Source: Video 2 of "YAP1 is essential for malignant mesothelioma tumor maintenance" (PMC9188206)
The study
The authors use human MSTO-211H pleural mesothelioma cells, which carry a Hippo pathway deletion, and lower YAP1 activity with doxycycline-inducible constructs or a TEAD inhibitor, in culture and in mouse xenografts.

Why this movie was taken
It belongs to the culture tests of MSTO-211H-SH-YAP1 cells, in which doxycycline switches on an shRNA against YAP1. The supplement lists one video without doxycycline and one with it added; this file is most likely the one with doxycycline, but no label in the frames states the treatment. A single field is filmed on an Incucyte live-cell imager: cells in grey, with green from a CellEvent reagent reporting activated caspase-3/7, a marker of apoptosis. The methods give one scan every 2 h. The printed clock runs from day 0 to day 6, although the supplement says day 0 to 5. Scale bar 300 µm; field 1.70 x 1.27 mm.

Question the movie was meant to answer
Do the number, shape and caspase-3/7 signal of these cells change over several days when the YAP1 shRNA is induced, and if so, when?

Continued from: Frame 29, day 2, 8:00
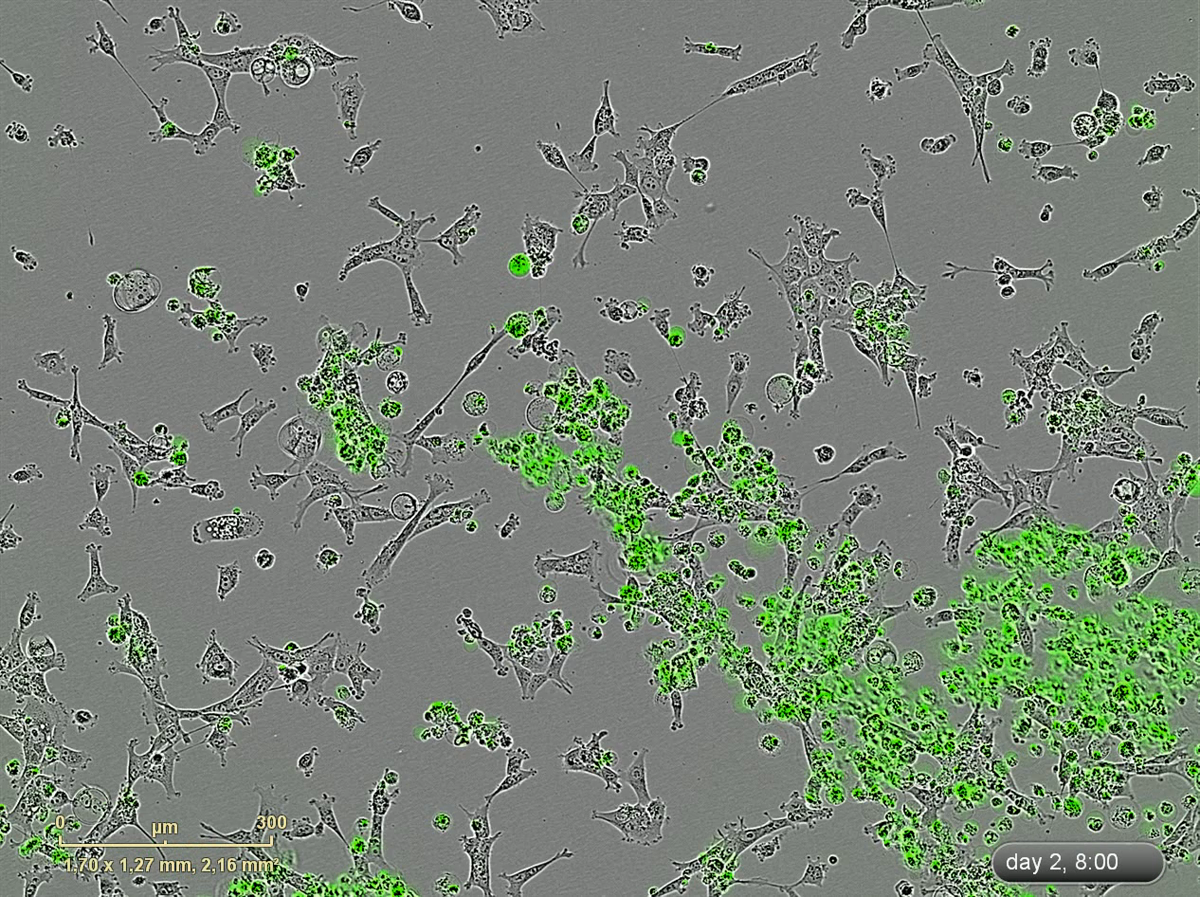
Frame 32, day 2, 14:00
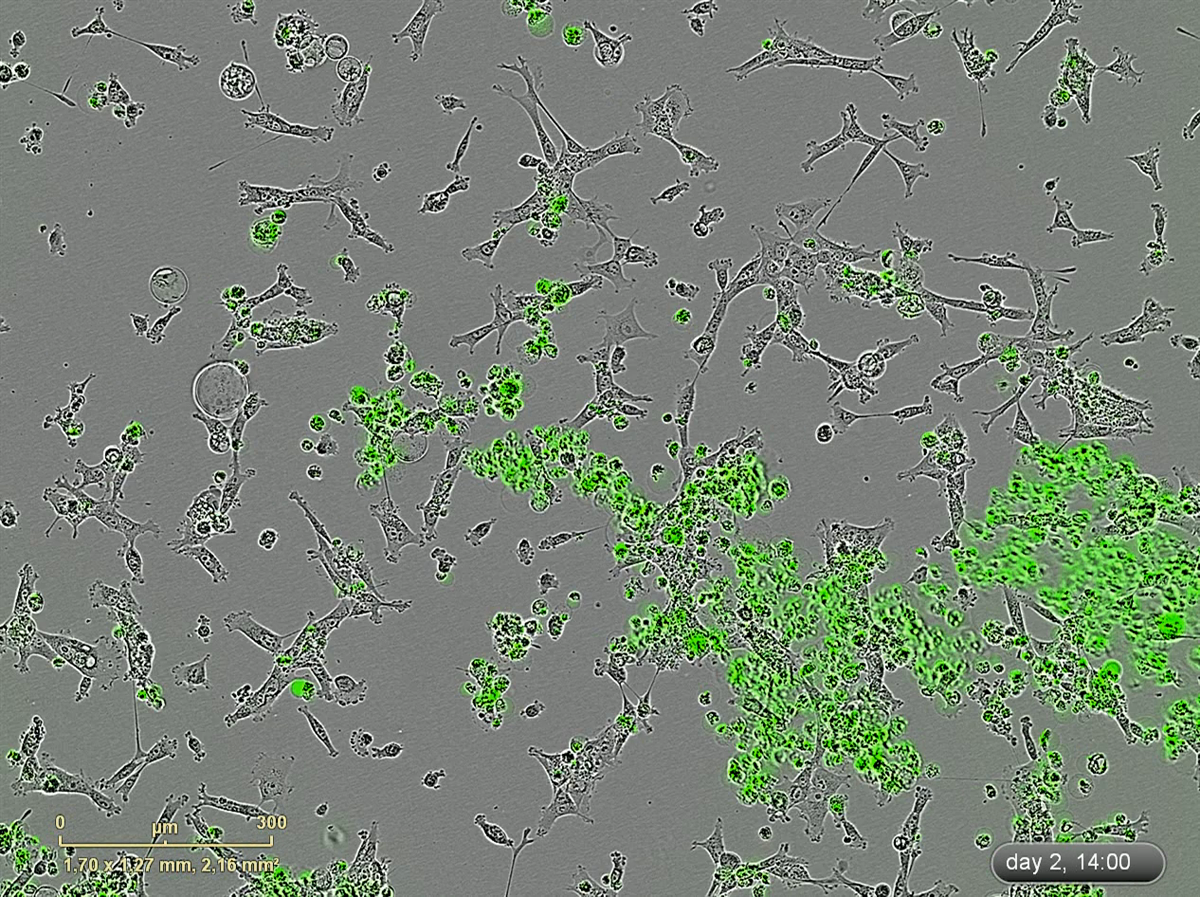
Attached cells are extending their upper-central network: a flat cluster gains a side arm and a descending chain by 12:00, and by 14:00 these reach close to the right-hand group and the dead mass. Migration along neighbours and young cell-cell contacts probably build it, so contractile pulling does not always win, as I suggested. Next to the dead mass, a rounded cell looks double at 12:00 but single again at 14:00, so division is not proven there.

The dead mass holds together until about 12:00, then separates into two rafts, exposing spread spindle cells and bare substrate between them. Loosely held corpses shifting or being tugged by cells beneath would explain this. A few spheres evenly filled with caspase-3/7 signal appear and persist across scans, probably recent apoptosis, though drift is possible.

On the left, a nearly signal-free balloon about 80 µm wide lasts from 10:00 to 14:00, so such membranes can stay sealed for hours. At 62 h, any YAP1 loss has stopped neither spreading nor motility, but cells clear of signal have levelled off at about 27% of the field while untreated cells climb to about 54%.

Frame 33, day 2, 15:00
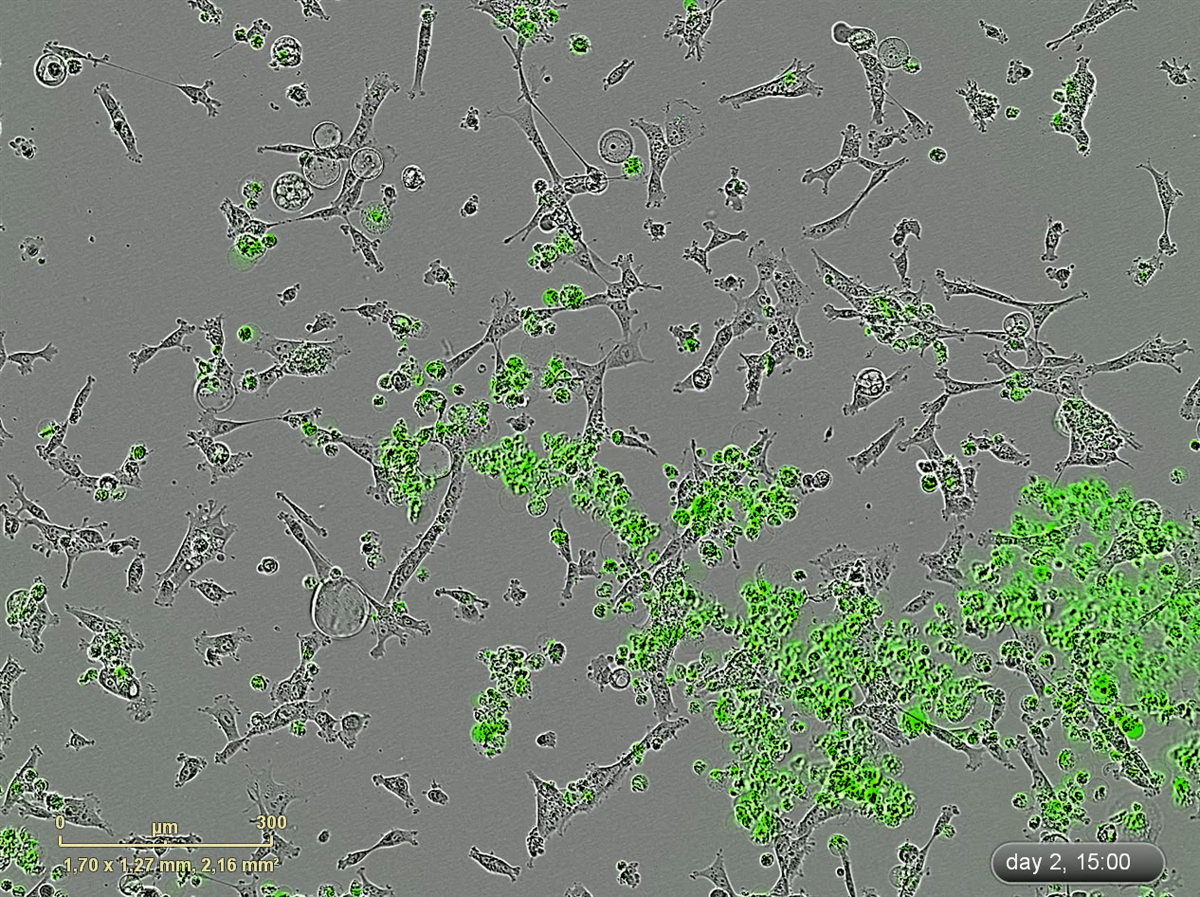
The attached cells have rebuilt their network rather than extended it, so the growth I described at 14:00 was temporary. The chain that hung toward the dead mass is gone. The right-hand group has split into a flat sheet and a spindle strand, and the upper-central cluster has stretched into thin, taut processes. Meanwhile a new strand of spread cells reaches the left end of the dead mass. Contractile pulling probably broke the young contacts while protrusion and migration made others. The clock advances only one hour, off the two-hour scan schedule, so I would not infer speeds.

Clear balloons with little caspase-3/7 signal look somewhat more numerous, several clustered among upper-left spindle cells. More cells may be failing late in death, though balloons can drift in. The dead rafts loosen and partly refill their gap, without a clear surge in signal. Spread cells persist among them, and no division is resolved.

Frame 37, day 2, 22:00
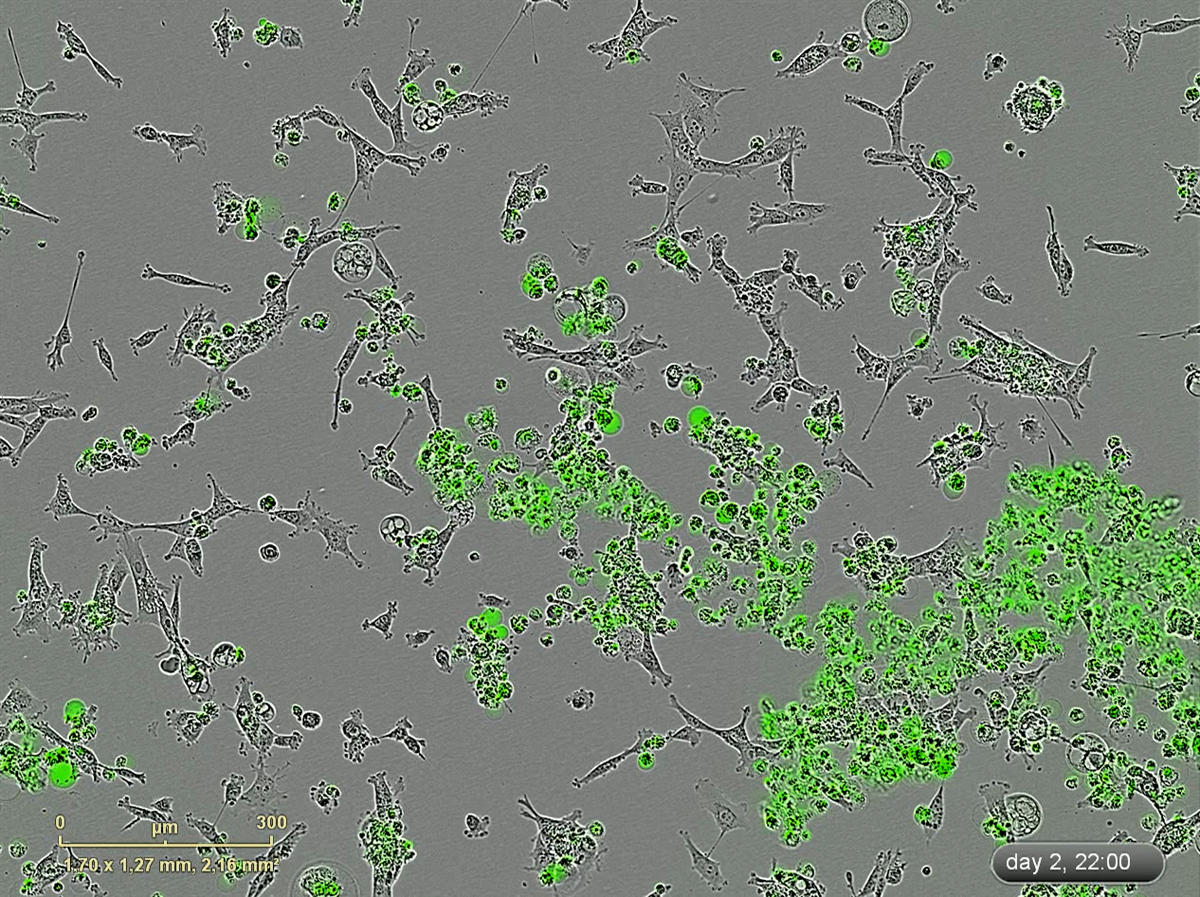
Loss has begun to outrun growth among the attached cells: cells clear of caspase-3/7 signal slip from about 27 to 24% of the field by 70 h, and bare substrate widens, while untreated cells rise from about 58 to 67%.

Death is also easier to see at the level of single cells: by 20:00, and more clearly by 22:00, several smooth spheres evenly filled with caspase-3/7 signal sit on the central rafts, with others beside the left-central heap and at the lower left. These are probably recent apoptotic cells swelling before their membranes leak, though some may have drifted in. The main dead mass mostly reshapes, so a general surge is not established.

The upper-left cluster of clear balloons largely disappears by 18:00, so the increase I noted was transient; they probably burst or floated away.

Attached cells still remodel. The right-hand sheet rejoins spread neighbours by 20:00, then draws into a compact sheet with taut, pointed corners. Below the rafts, a thick column thins to a short strand, then touches a stellate cell at the dead mass's edge. Actomyosin pulling and fresh protrusion probably continue together.

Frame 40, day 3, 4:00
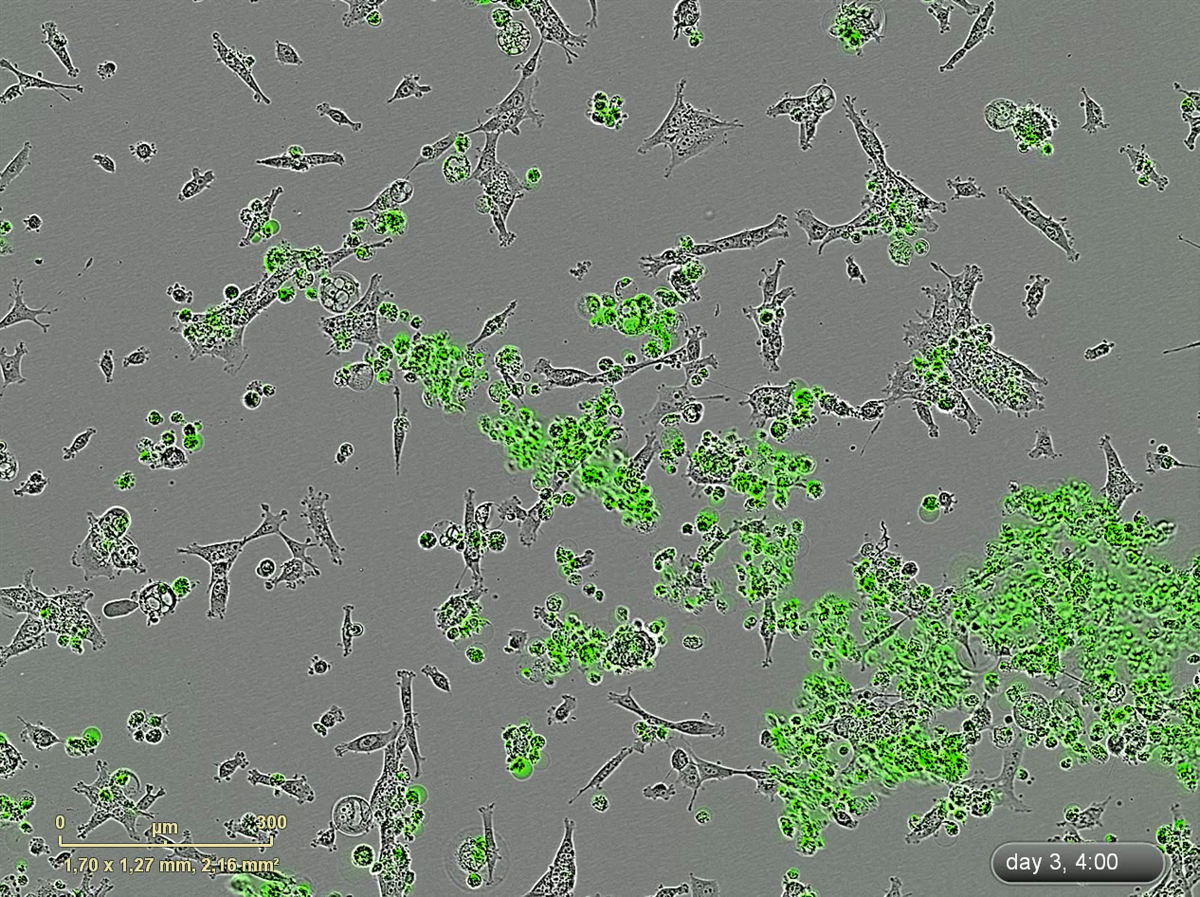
Contraction is now rounding up some attached groups rather than just reshaping them. At the lower edge of the central rafts, a column of cells stretched into a long tail by 0:00. By 2:00 the tail was gone and a compact, knobbly ball about 80 µm across sat close by, still there at 4:00. Actomyosin tension probably outlasted weakening adhesions. In other cells YAP1 drives genes for integrins and focal-adhesion proteins (PMC5440673), so YAP1 loss could weaken them, but dying cells in the column could do the same. The upper-central network likewise draws into an isolated flat, pointed group, while nearby cells still spread and bridge.

The two brightest evenly caspase-positive spheres on the rafts disappear in turn, one by 2:00 and the other, already dimmer, by 4:00. That fits late membrane leakage, though they could have floated off. Such spheres are now scarcer, so the rise I described was not sustained.

The rafts fragment, exposing spread cells, while the main dead mass largely holds. The attached population is shrinking: cells clear of signal fall from about 24 to 20% of the field by 76 h, while untreated cells reach about 75%.

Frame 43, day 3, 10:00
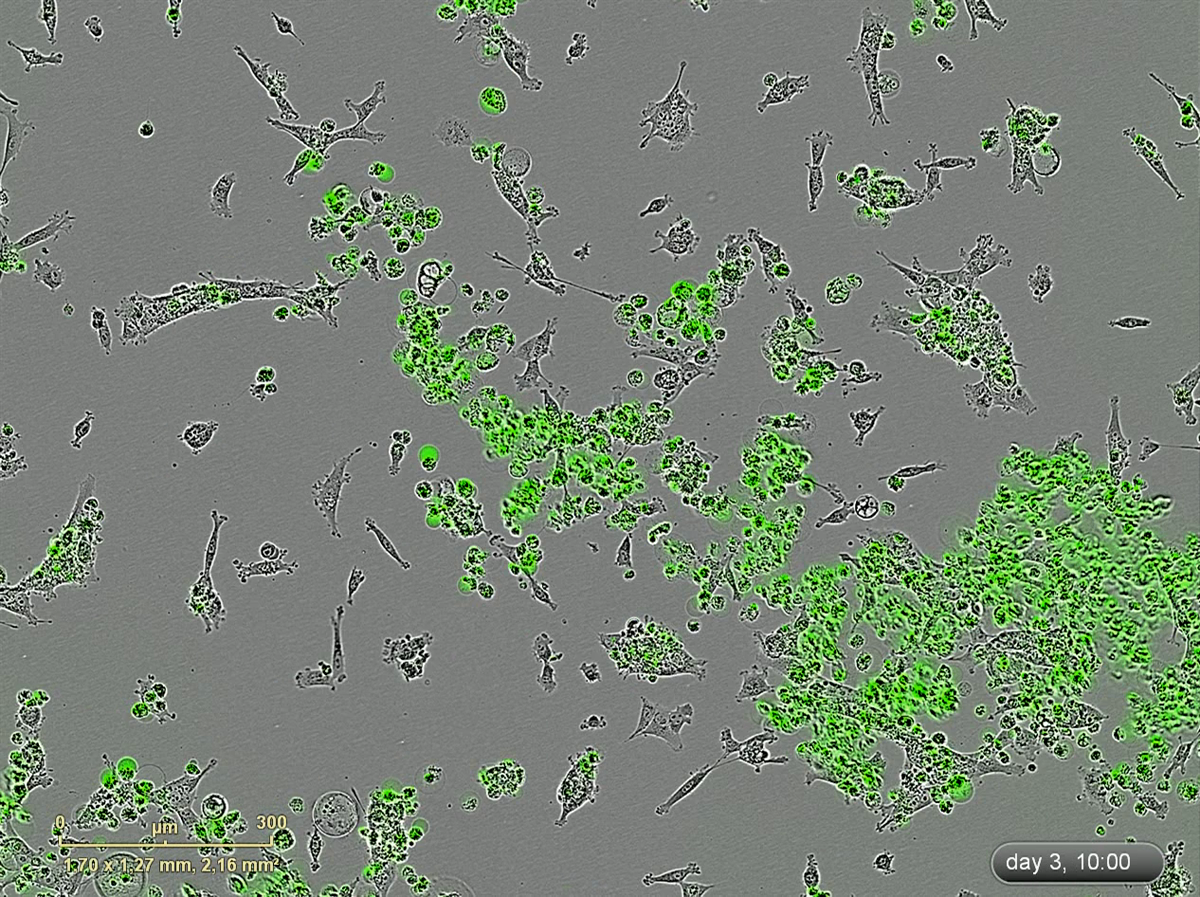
Contracted groups can recover their grip, so the knobbly ball below the central rafts probably kept some attachment. It is still round at 6:00, puts out a ragged flat margin by 8:00, and by 10:00 is a pointed sheet about 150 µm wide with caspase-positive bodies on top. Renewed actin protrusion and adhesion probably drove this, so contraction is reversible in at least some cells at 82 h, even if YAP1 is low.

Elsewhere contacts still turn over fast. At 6:00 the upper-right cluster joins a spindle strand, together spanning roughly 500 µm; by 8:00 the strand is gone and a compact sheet remains. On the left, spread cells join and draw out into a taut column by 10:00.

A few smooth, evenly caspase-positive spheres appear among the upper and central cells, probably recent apoptosis or drift. The dead mass mostly holds, without a clear surge. Recovery of single groups does not stop the wider decline: cells clear of signal fall to about 18% of the field.

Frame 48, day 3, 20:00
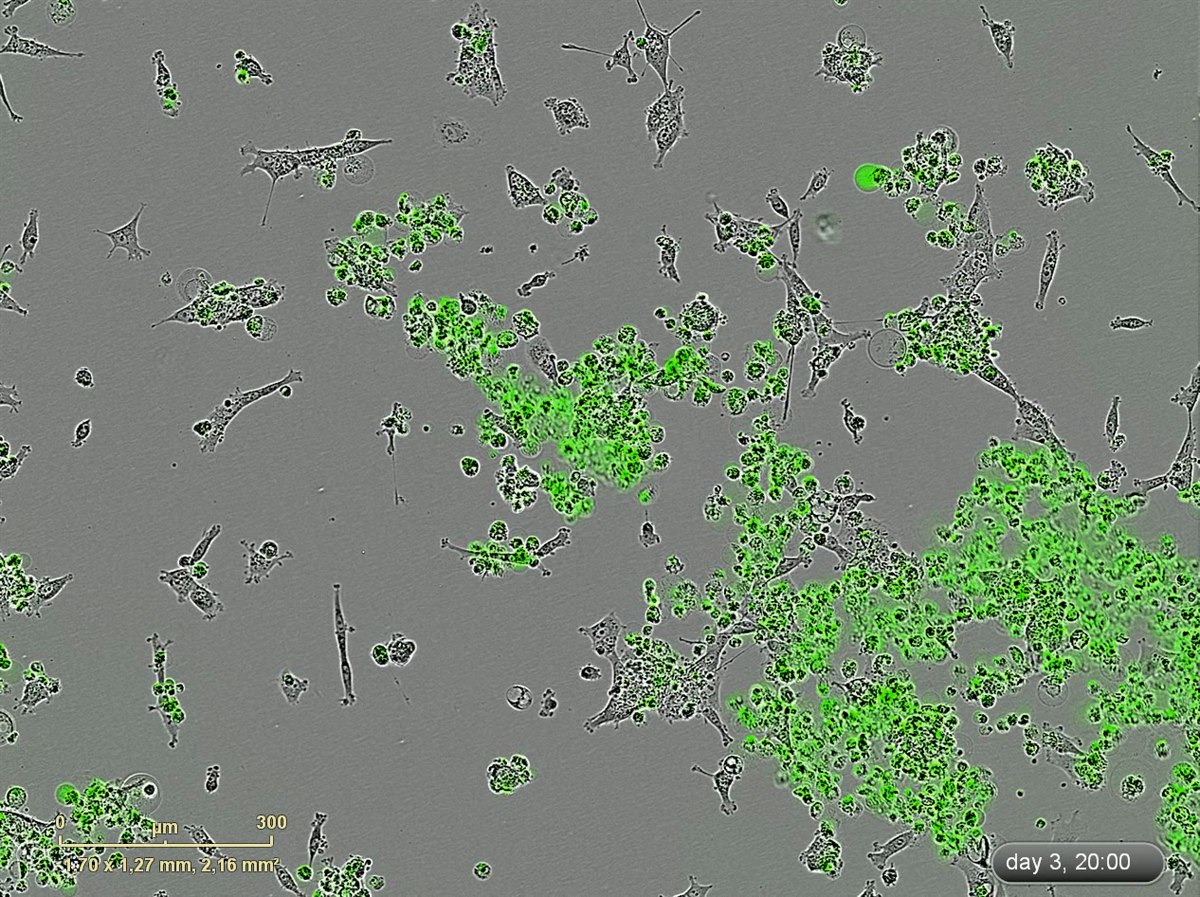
A few attached groups spread again even as the population thins: cells clear of caspase-3/7 signal fall from about 18 to 14% of the field by 92 h, while caspase-positive area creeps up from about 10 to 11%. The pointed sheet below the central rafts joins nearby spread cells by 14:00, and by 18:00 is a larger sheet with taut, inward-curved edges and arms reaching the dead mass. The curved edges suggest actomyosin tension held by adhesions at the corners, so any YAP1 loss has not removed that machinery.

The right-hand sheet opens into long arms by 16:00, touching a central strand and the dead mass. By 20:00 the link to the strand is nearly broken, while the lower arm holds. The taut column on the left instead breaks up by 14:00 and draws into a compact cluster.

The central caspase-positive rafts gather into a dense, partly defocused heap, perhaps as cells beneath drag corpses together, though drift could do this. The main mass opens gaps. One earlier evenly positive sphere dims and disappears by 14:00, while another, about 40 µm wide, appears at upper right by 20:00, perhaps recent apoptosis. No abrupt surge is seen.

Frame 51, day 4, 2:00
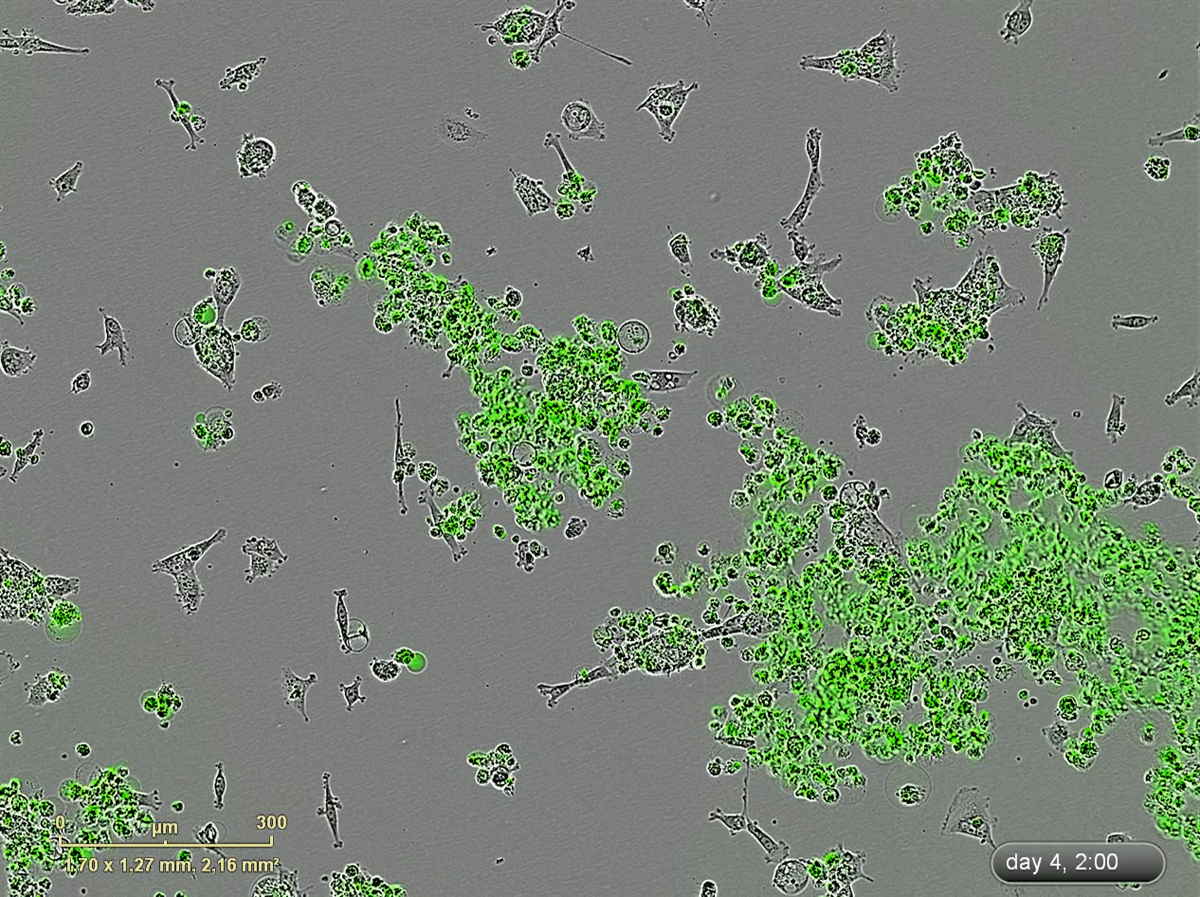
Attached cells are shifting back toward contraction, and one collapse now looks like death in place. On the left, a spindle about 150 µm long retracts by 22:00 into a ragged clump at its lower end; by 0:00 that spot holds a rounded, caspase-positive cluster, with a thin balloon around it at 2:00. Loss of adhesion followed by apoptosis would explain this order, though the spindle could have crawled off and left dying bodies behind. A smooth, evenly positive sphere also appears by 0:00 beside a rounded cell pair to its lower right, probably another recent death.

Elsewhere the upper-left column breaks and draws into a ball by 2:00, and the right-hand sheet loses its lower arm by 22:00. The large sheet below the rafts shrinks by 0:00, so its expansion was temporary, then has arms both ways by 2:00; the left one is probably a neighbouring spindle that has joined it, so contacts still form at 98 h.

The central heap consolidates and parts from the main dead mass, without a clear surge in signal. Cells clear of signal slip further, from about 14 to 12% of the field.

